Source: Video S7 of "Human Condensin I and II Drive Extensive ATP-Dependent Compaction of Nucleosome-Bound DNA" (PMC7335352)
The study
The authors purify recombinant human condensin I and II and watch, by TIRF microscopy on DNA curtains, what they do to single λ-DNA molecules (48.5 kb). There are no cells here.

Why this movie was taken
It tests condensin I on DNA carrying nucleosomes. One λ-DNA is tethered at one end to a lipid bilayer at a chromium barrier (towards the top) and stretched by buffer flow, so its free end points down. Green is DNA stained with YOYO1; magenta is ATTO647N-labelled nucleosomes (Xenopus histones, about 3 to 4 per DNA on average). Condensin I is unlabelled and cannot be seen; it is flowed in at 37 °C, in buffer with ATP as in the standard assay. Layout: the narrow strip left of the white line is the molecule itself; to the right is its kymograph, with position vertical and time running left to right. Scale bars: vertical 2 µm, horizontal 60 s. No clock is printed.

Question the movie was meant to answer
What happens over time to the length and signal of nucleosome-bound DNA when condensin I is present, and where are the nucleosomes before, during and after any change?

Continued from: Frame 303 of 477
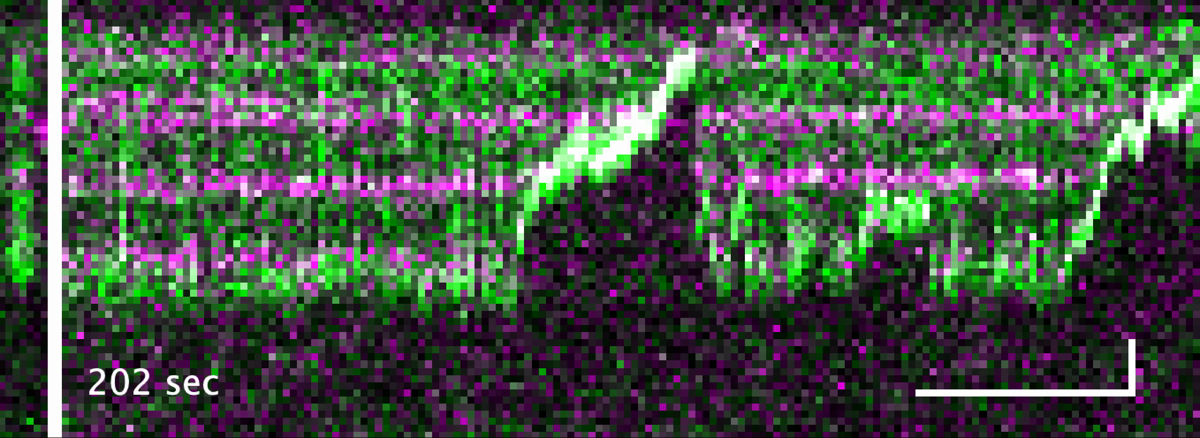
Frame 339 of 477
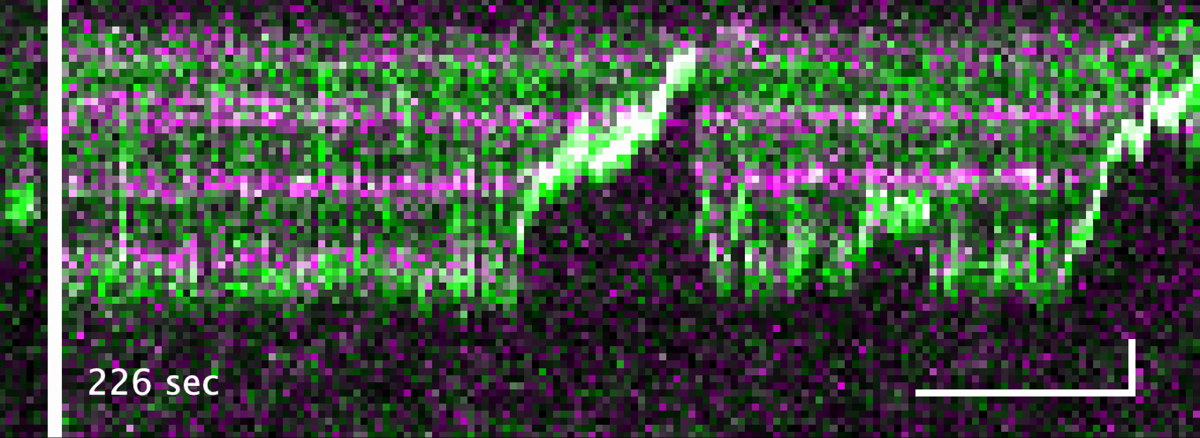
Condensin I has probably begun a second full round of compaction. From 202 to 208 s the DNA stays nearly extended and flickers. At 210 s its end is drawn in about 1 µm, and it is out again by 212 s, another brief pull or fluctuation. YOYO1 then forms a small patch at the free end at 218 s, a bright cluster about 8 µm from the tether by 222 s, and one just under 7 µm by 226 s, with the stretch beyond it emptied. That is about 1 µm in 4 s, again near 1 kb per second. The ordered advance, and the kymograph's persistence of this cluster for more than 10 s, distinguish it from flicker and from the short-lived gathering at 186–188 s. Starting again at the slack end fits low-tension loading, by the same condensin or a new one.

The lower mid-molecule nucleosome, seen in place at 210 s, lies just upstream of the cluster, and its kymograph band continues undisturbed, so it is not yet gathered. Whether it obstructs is unknown, but the first round passed it. An ATTO647N spot farther out at 210 s may be the free-end nucleosome, though one frame cannot settle its survival.

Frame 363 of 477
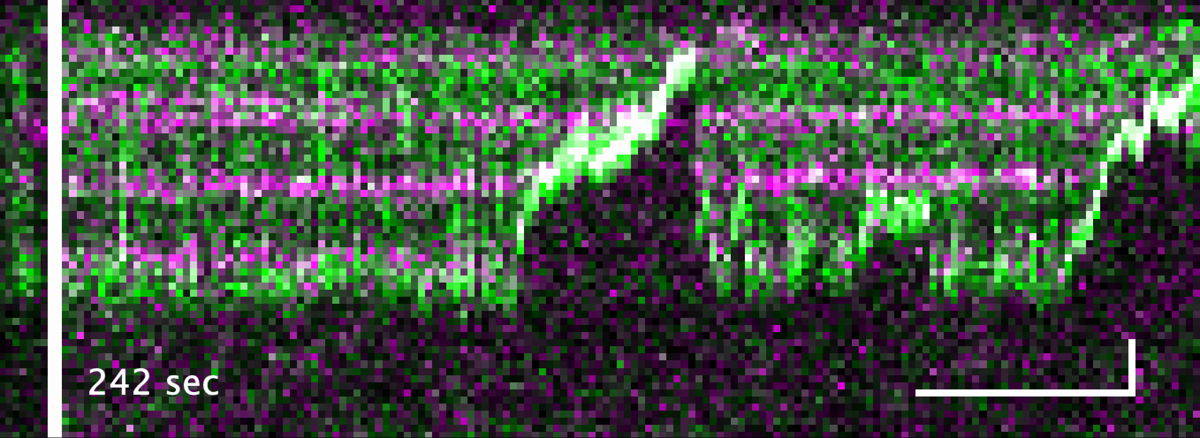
Condensin I stalls, holds its second cluster for about 14 s, then lets go. From 226 to 240 s the YOYO1 cluster stays just under 7 µm from the tether with the stretch beyond it empty, dimming briefly at 230 s without re-extending. At 242 s it is gone and dim DNA reaches about 10 µm, so this loop was lost within a single 2 s interval, as abruptly as the first. Persistence followed by collapse supports a real motor grip at 222–226 s rather than chain fluctuation.

The first round compacted well past this point, so tension alone is unlikely to have caused either stall or release. The cluster halts about 1 µm short of the lower mid-molecule nucleosome, whose weak ATTO647N signal stays upstream of it at 230 s and whose kymograph band continues through the release. That nucleosome could have obstructed the motor, but it was passed before, and an intrinsic pause or a weaker grip fits equally well. This cluster is bright in YOYO1 yet nearly lacks ATTO647N, so the stronger ATTO647N in the first-round cluster was not YOYO1 light leaking into that channel. A gathered free-end nucleosome would be too dim to recognise here.

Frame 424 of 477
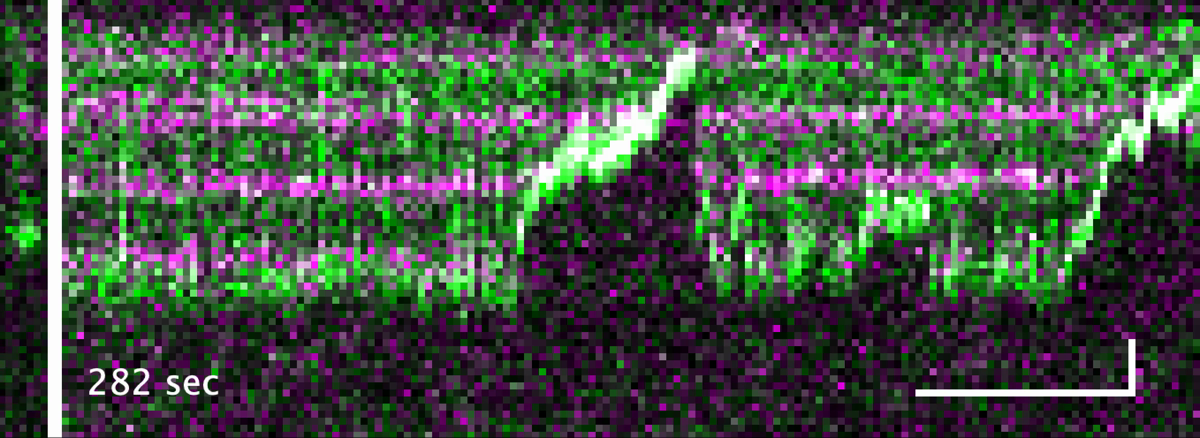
Condensin I has probably begun a third round of compaction, after about 40 s in which the DNA stayed extended. From 242 to 276 s the chain only flickers: YOYO1 brightens along the free-end half at 248 s, fades by 254 s, and still reaches about 9.5 µm at 276 s. By 282 s it has gathered into a bright cluster about 8 µm from the tether, with the stretch beyond emptied. One snapshot could be slack DNA bunching, but the kymograph shows this cluster continuing to climb. Starting at the slack end again fits low-tension loading; whether the same condensin re-engaged or a new one arrived is unknown.

The lower mid-molecule ATTO647N spot recurs in place from 248 to 270 s, so that nucleosome survived the second release. It weakens from 272 s, while the cluster is still more than 1.5 µm away or not yet formed. The DNA is also dim at 272–278 s, so the chain may simply have swung away from the surface, but bleaching or loss is possible. The free-end band also reappears at 244–280 s, dimmer than before round one, so that nucleosome probably outlasted both releases with some label lost. The cluster at 282 s shows little clear ATTO647N.

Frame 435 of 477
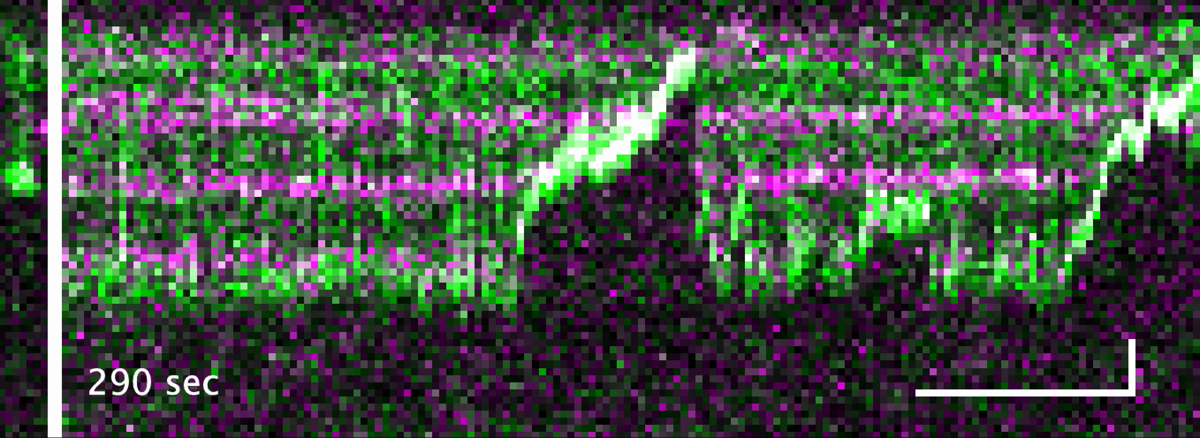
Condensin I has resumed reeling in DNA, confirming the third round of compaction suspected at 282 s. The YOYO1 cluster barely moves until 284 s, then climbs against flow by about 0.5, 0.7 and 0.9 µm in successive 2 s steps. It reaches just under 6 µm from the tether at 290 s and leaves the stretch beyond empty. That is very roughly 2 kb per second, faster than the earlier bursts and close to initial loop growth in Xenopus metaphase extract (PMC7316503). More than one motor, or lower drag on the shortened chain, could explain the acceleration. Tension is evidently not yet limiting.

By 290 s the cluster has reached the position of the lower mid-molecule nucleosome without slowing. That weakens the idea that this nucleosome caused the second-round stall, with one caveat: its ATTO647N is already close to background there at 284–288 s, so it might have lost its label, or left, before the cluster arrived. ATTO647N overlaps the cluster weakly at 286–288 s and along its tether-facing side at 290 s. That is compatible with the nucleosome being gathered up, as in the first round, but does not prove it.

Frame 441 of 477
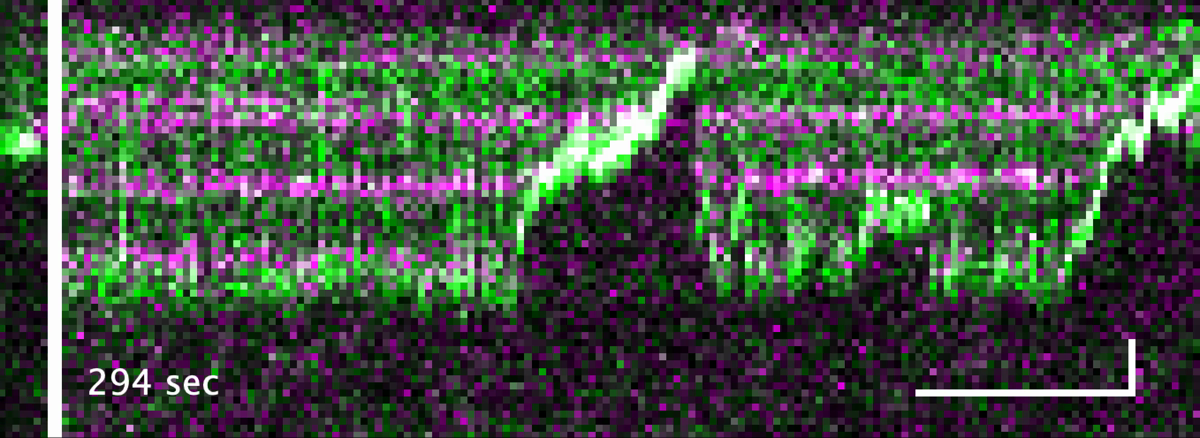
Condensin I carries its DNA past the lower mid-molecule nucleosome position, then slows. The YOYO1 cluster climbs about 0.9 µm from 290 to 292 s, as fast as the preceding step, but only about 0.3 µm by 294 s, ending near 4.5 µm from the tether. A faint upstream strand at 292 s shows the cluster still joined to tethered DNA, while the stretch beyond is empty, so the loops are held.

No ATTO647N remains at that nucleosome's old position. The cluster's own ATTO647N at 292 s is only modestly above that of the second-round cluster, so gathering is likely but not secure. The stronger overlap at 294 s is less certain because the surface-stuck histone lies next to the cluster.

The first round also slowed near here, about 5 µm from the tether, before accelerating again. Local tension or the upper mid-molecule nucleosome ahead might contribute, but a single 2 s step could also be an ordinary motor pause or chain fluctuation.

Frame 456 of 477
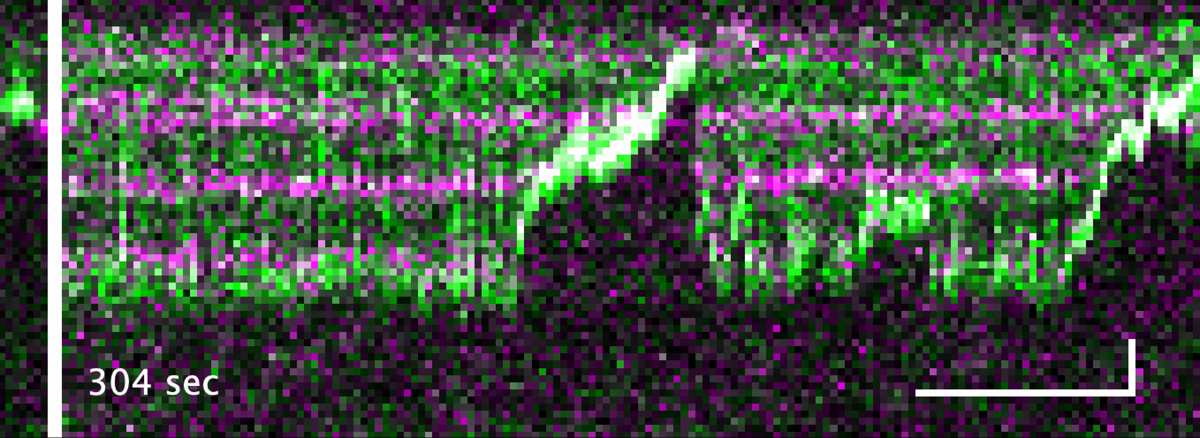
Condensin I pauses while holding its loops, then resumes and gathers roughly two-thirds of the DNA's original extension. The YOYO1 cluster wavers about 4.5 µm from the tether from 294 to 300 s, then climbs about 0.8 µm by 302 s and another 0.5 µm by 304 s, roughly 1–2 kb per second. The slowing at 294 s was therefore a real pause of about 6 s, not one noisy step.

The first round paused near here too, with the cluster just downstream of the upper mid-molecule nucleosome. That nucleosome might delay the motor, but two pauses cannot distinguish this from local tension or intrinsic stalling. It does not block condensin, since the cluster has now passed its position.

ATTO647N overlaps the cluster at 302 and 304 s, even after it climbs past the surface-stuck histone, which stays behind. Gathered nucleosomes therefore probably remain aboard again, though their number cannot be resolved.

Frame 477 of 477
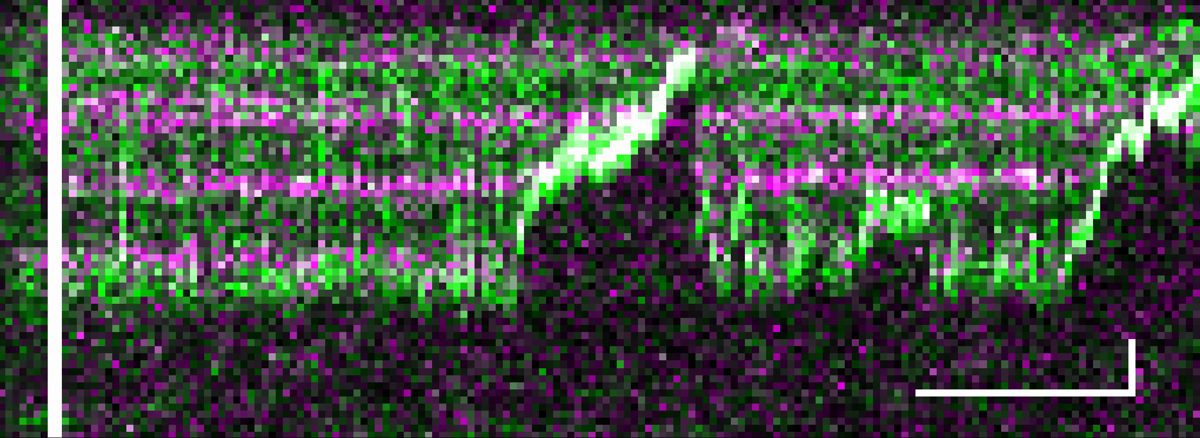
Condensin I stalls briefly, then resumes compacting and still holds its loops at 316 s, the last timed point. The YOYO1 cluster slips back about 0.3–0.4 µm by 306–310 s, climbs to 2.8 µm from the tether at 312–314 s and reaches about 2.3 µm at 316 s, so more than three-quarters of the DNA's extension has been taken up. The first round ran through here, so tension alone again cannot explain the pause. A YOYO1 tail stretches more than a micrometre beyond the cluster at 314 and 316 s, probably slack DNA escaping the grip while the rest is reeled in.

ATTO647N in the cluster is strong to 310 s, then falls steadily through 316 s although YOYO1 stays bright. Faint ATTO647N lies with the tail, separate from the surface-stuck histone. Nucleosomes may be slipping out with that DNA, but bleaching or blinking could also dim the cluster.

The final frame, clockless, shows dim, extended DNA and repeats the first frame, so it is not a third release.

Overall, condensin I repeatedly compacts and releases this DNA. The nucleosomes do not block it permanently, and those at mid-molecule keep their place after the first two releases.

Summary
Human condensin I is an ATP-driven motor that probably reels λ-DNA into loops. Being unlabelled, it shows itself only through the DNA. Until 124 s, flow keeps the DNA about 10 µm long, and its brief YOYO1 flickers are probably polymer fluctuations. By 126 s, slack DNA at the free end has gathered into a cluster that climbs against flow, pauses about 5 µm from the tether (140–152 s), then advances in bursts near 1 kb per second to under 2 µm by 172 s. The loops collapse between 174 and 176 s, and the DNA re-extends to nearly its full length. A brief gathering at 186–188 s draws the end in and fails at once. A second full round (218–226 s) stalls just under 7 µm, holds to 240 s and is released by 242 s. A third is under way by 282 s, pauses at 294–300 s and 304–310 s, and still holds its loops about 2.3 µm from the tether at 316 s. The clockless final frame repeats frame 1, so it is not a release. Mid-molecule nucleosomes are passed, probably gathered, and return near their original positions after release.

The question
The movie answers partly. Length is clear: nucleosome-bound DNA shortens by more than 80%, re-extends, shortens by about a third and releases, then shortens by more than three-quarters, while YOYO1 concentrates into the moving cluster (frames 210–264, 339–363, 424–476). Before compaction, ATTO647N holds steady positions near the tether, at upper and lower mid-molecule and near the free end. One member of the upper pair fades by about 100 s without any compaction, by bleaching or loss. During compaction, bands vanish as the cluster passes, and the first-round cluster carries far more ATTO647N than the equally bright second-round cluster. The overlap is therefore real, and nucleosomes probably travel with the DNA (frames 210–258). Afterwards both mid-molecule bands resume within about 0.3 µm of their old positions, and the free-end band returns dimmer (frames 264–424). Nucleosomes therefore do not block condensin permanently. In other work condensin carries even much larger obstacles into its loop (PMC10199080). Whether these nucleosomes lie inside loops, and why ATTO647N in the cluster fades at 312–316 s, remain unresolved in this single molecule, which has no ATP-free control.

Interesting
1. Every round starts at the slack free end, suggesting that condensin engages best at low tension. Confidence is moderate: three full rounds and one brief one, and clusters also form there most easily. Labelled condensin on doubly tethered DNA at set slack would test it.

2. Rounds one and three pause just downstream of the upper mid-molecule nucleosome (140–152 and 294–300 s), and round two stalls about 1 µm short of the lower one. Nucleosomes might delay the motor, but confidence is low. The first round passed the lower one, tension also depends on position, and in the same study's labelled-condensin movie on DNA without nucleosomes the cluster also stalls for minutes and slips back. Placing nucleosomes at chosen sites, with many bare molecules as control, would separate these.

3. Both full releases fall within a single 2 s interval, and full compaction restarts after roughly 40 s, with a failed attempt about 10 s after the first. One critical grip may fail, with condensin remaining nearby or being replaced. Rapid loss is clear; its cause is not. Imaging labelled condensin faster, then washing free protein away, would show whether the same complex restarts.

